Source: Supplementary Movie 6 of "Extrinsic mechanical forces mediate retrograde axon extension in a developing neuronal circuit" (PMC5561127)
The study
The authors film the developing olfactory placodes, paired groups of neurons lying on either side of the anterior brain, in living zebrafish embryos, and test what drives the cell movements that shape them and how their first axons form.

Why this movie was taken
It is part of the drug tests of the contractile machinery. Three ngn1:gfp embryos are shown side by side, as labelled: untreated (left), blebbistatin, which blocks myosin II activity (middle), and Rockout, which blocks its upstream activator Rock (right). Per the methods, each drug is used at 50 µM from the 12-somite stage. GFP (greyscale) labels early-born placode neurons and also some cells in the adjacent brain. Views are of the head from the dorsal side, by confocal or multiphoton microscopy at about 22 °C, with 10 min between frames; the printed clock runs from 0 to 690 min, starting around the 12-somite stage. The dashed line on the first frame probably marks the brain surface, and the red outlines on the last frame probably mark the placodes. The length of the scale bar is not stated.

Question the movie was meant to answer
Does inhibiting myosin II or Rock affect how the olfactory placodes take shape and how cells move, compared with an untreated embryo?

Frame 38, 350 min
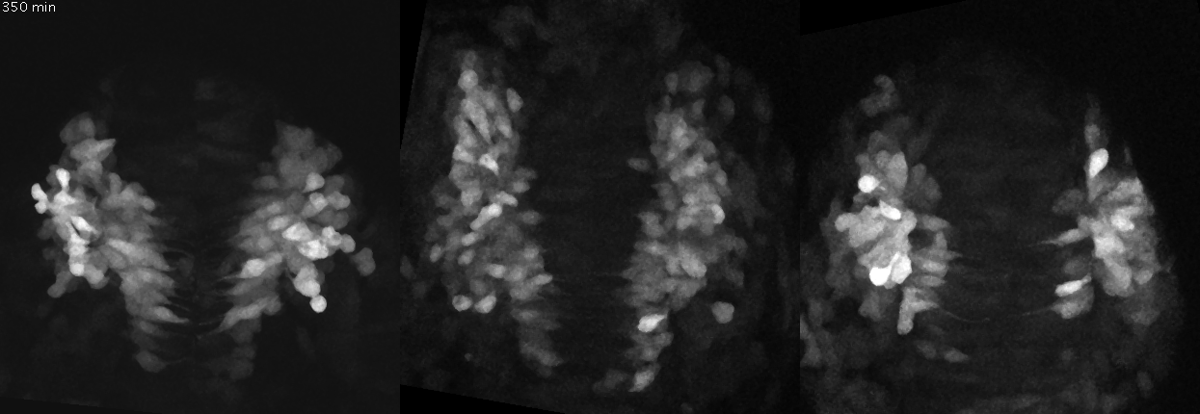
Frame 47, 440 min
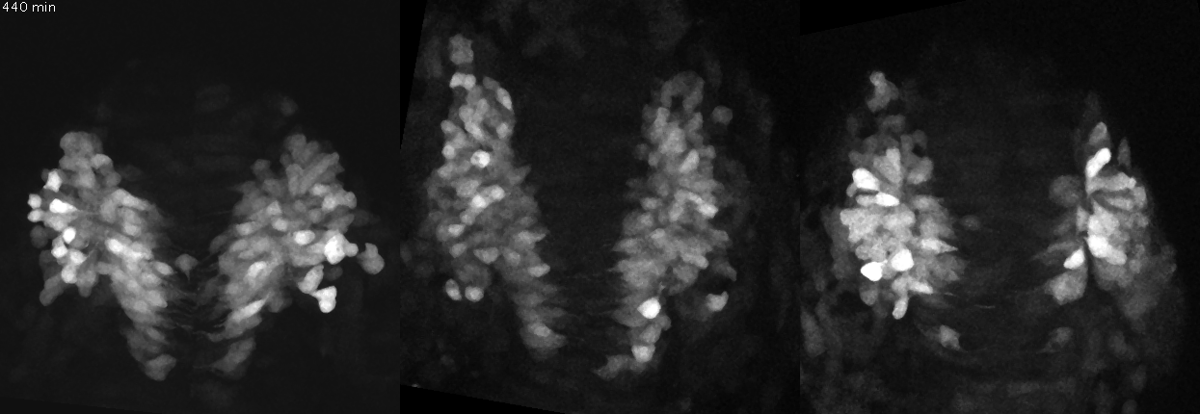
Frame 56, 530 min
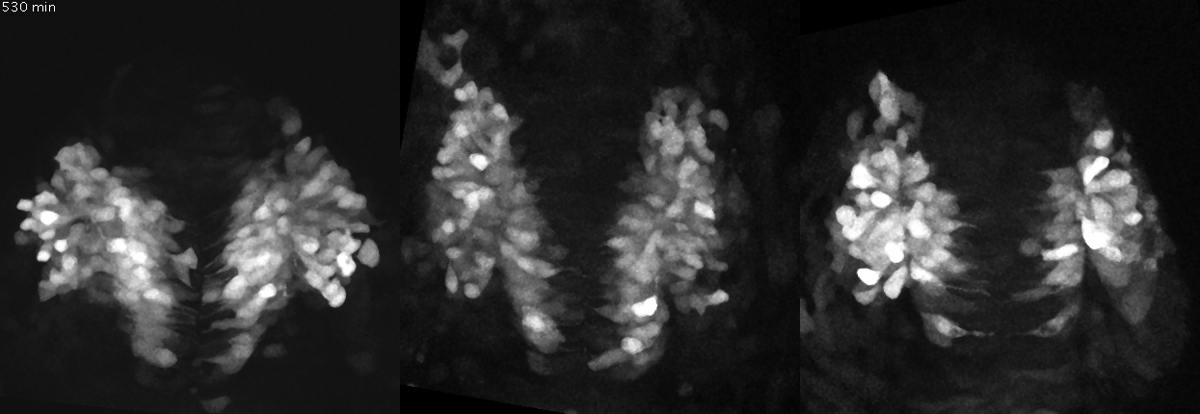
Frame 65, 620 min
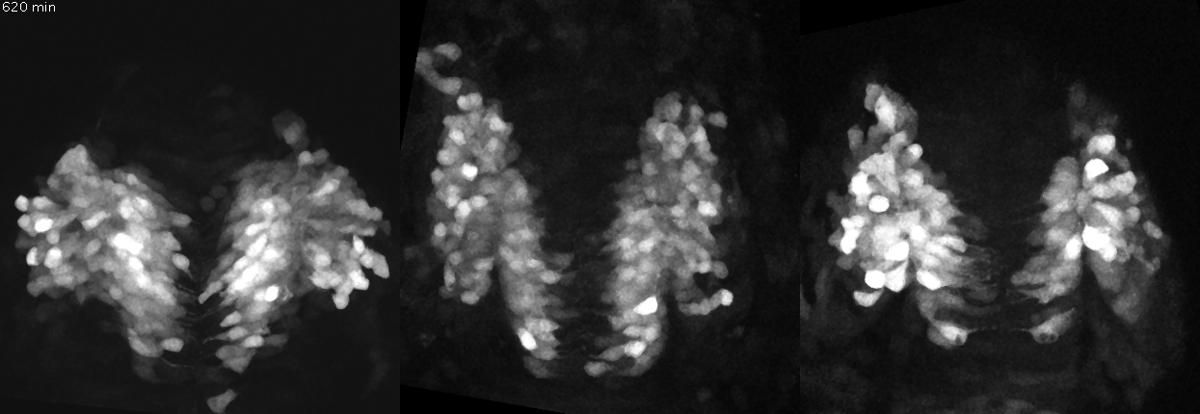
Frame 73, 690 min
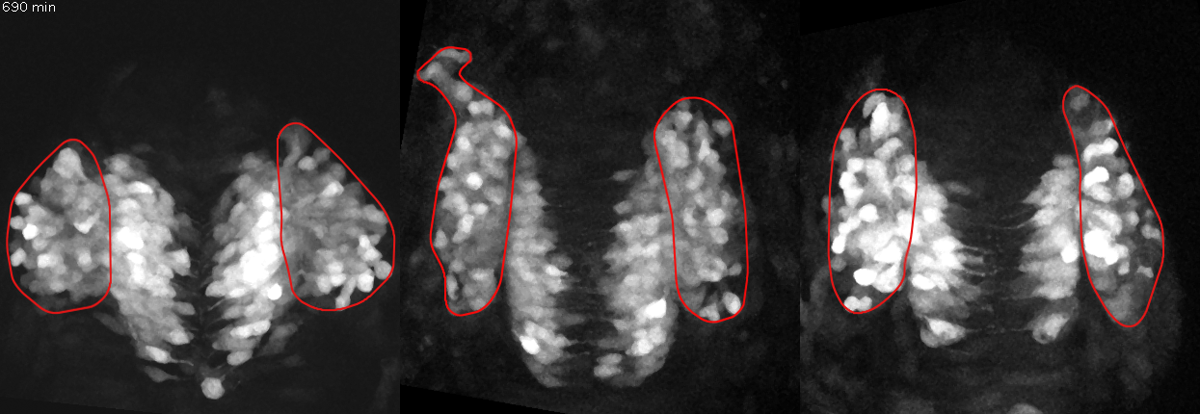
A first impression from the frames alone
Outward movement is lost only in its late phase under both drugs. All three pairs move apart until about 170 min, but from about 350 min only the untreated pair keeps spreading. Inference: early and late outward movement could have different drivers, with only the late one needing contractility, in the placode or in surrounding tissue such as the forming eye. Known work describes late outward movement as the step in which cell bodies leave axon tips at the brain, so this phase matters for axon length.

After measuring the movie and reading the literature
Drugged nose rudiments slow their spreading partway through
In one movie, the nose rudiments of two fish embryos, each given a different contractility-blocking drug, moved outward about as fast as in one untreated embryo until about five hours and then slowed strongly, while the untreated rudiments kept moving at a steady pace.

What cannot be tested comes first: there is one embryo per drug, no other movie with these drugs, no late drug addition and no view of the eye. Cause is therefore open.

The olfactory placodes form as two strips of neurons that shorten beside the brain while cell bodies move outward, leaving axons behind. The first reader saw all three pairs spread early but only the untreated pair keep spreading. The pixels support this. From 350 min to the end, 43 of 46 tracked points in the untreated embryo moved out more than 5 µm, against 18 of 56 under blebbistatin and 12 of 46 under Rockout. Means were 11.7, 3.5 and 2.7 µm per side; a second tracker gave 12.9, 3.0 and 0.8. Between 170 and 350 min the means were similar: 3.4, 2.5 and 3.3. Edge profiles agree late, less securely early. Drift in the Rockout panel cancels between left and right.

Several results narrow the claim. Untreated outward speed is nearly steady, with no separate late phase, and the paper's ten-embryo width curve rises smoothly. Relative to brain cells about half of the late gain remains under drugs. Only 23 of 56 and 26 of 46 drug tracks fell below half their own earlier rate. The region worst affected differs between drugs.

I tested whether drug embryos are merely late, matching them by the closing gap between brain GFP bands. At gaps of 52-35 µm both are several times slower than untreated. But Rockout is close to untreated at 35-31 µm and never reaches the last stage, so delay may contribute. The authors report normal developmental speed.

The best account, at about 0.5 and inferred, is the paper's own: outward movement is passive and fails when tissue shaping stalls. It is imperfect, since in Rockout early shortening was near normal, and untreated outward movement outlasts most shortening. A later contractile driver outside the placode, such as the eye, is possible; blebbistatin slows optic cup folding and the source suggests eye shear.

The source already reports narrower, longer placodes and altered tracks, and says lateral movement is affected. It does not plot when. A referee asked which stage of movement is affected. What is left as new is that timing, in one embryo per drug: modest, and awaiting late drug addition in staged embryos.

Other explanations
1. Gradual onset of the drug effect from 12s, so early movement escapes (about 0.15, inference). For: early movement near normal under both drugs. Against: AP narrowing under blebbistatin is already less than untreated by about 200 min. Not testable here.

2. Two drivers, only the later one needing contractility somewhere in the head, e.g. eye (about 0.2). For: Rockout's near-normal early narrowing; blebbistatin at 50 µM delays optic cup folding (PMC5110244); eye shear is proposed in the source. Against: no break between phases in untreated; eye not visible.

3. Slower schedule or different starting stage (about 0.1 as the whole cause). Test run: matching embryos by the gap between brain GFP bands. For: the brain gap lags in both drugs, Rockout most. At gap 60-52 µm rates are similar (0.95, 1.17, 0.75 µm/h), at 35-31 µm Rockout is near untreated (1.00 against 1.20), and Rockout never reaches 26 µm, so its last stretch cannot be compared. Against: at gap 52-42 the rates are 1.65 untreated, 0.22 blebbistatin, 0.36 Rockout; at 42-35, 1.48, 0.23, 0.25; at 35-26, outward 5.6 against 3.0 µm for blebbistatin. Authors report normal speed (Supp Fig 12). The gap may itself depend on myosin.

4. Tilt, drift or projection (about 0.05). For: maximum projection hides depth. Against: left and right agree in all three embryos, drift cancels.

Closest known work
Nearest: PMC5561127 (opened, source): same drugs, tissue and movie; lateral defect reported. Left as new: only when the outward movement fails.
PMC5110244 (opened, passages): blebbistatin, including 50 µM, delays zebrafish optic cup folding; passages read do not treat the placode.
PMC11666240 (opened, passages): laminin mutant with unchanged total mediolateral displacement of placode cells; no myosin drug in passages read. It cites Monnot et al. 2022, which the search did not return, so it is unchecked.
PMC7044464 (not opened, abstract opening only): optic cup needs neural crest.

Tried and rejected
Mask-percentile separation misled early because faint skin cells inflate it; half-max edges failed after about 630 min in untreated as brain GFP brightened. A check failed on an argument and a check returned nothing; both redone. Stage drift rejected as cause (cancels in separation). Complete late loss rejected. Distinct late burst in untreated rejected. Whole-schedule delay tested by brain-gap matching: does not explain the middle windows, not excluded at the end of Rockout. My earlier rough statement that Rockout does not clearly lag at matched gap is corrected by this test: it lags at 52-35 µm. HUA movie looked at but one-sided, not scored; its placode band shows little late widening by eye, which is not supportive.

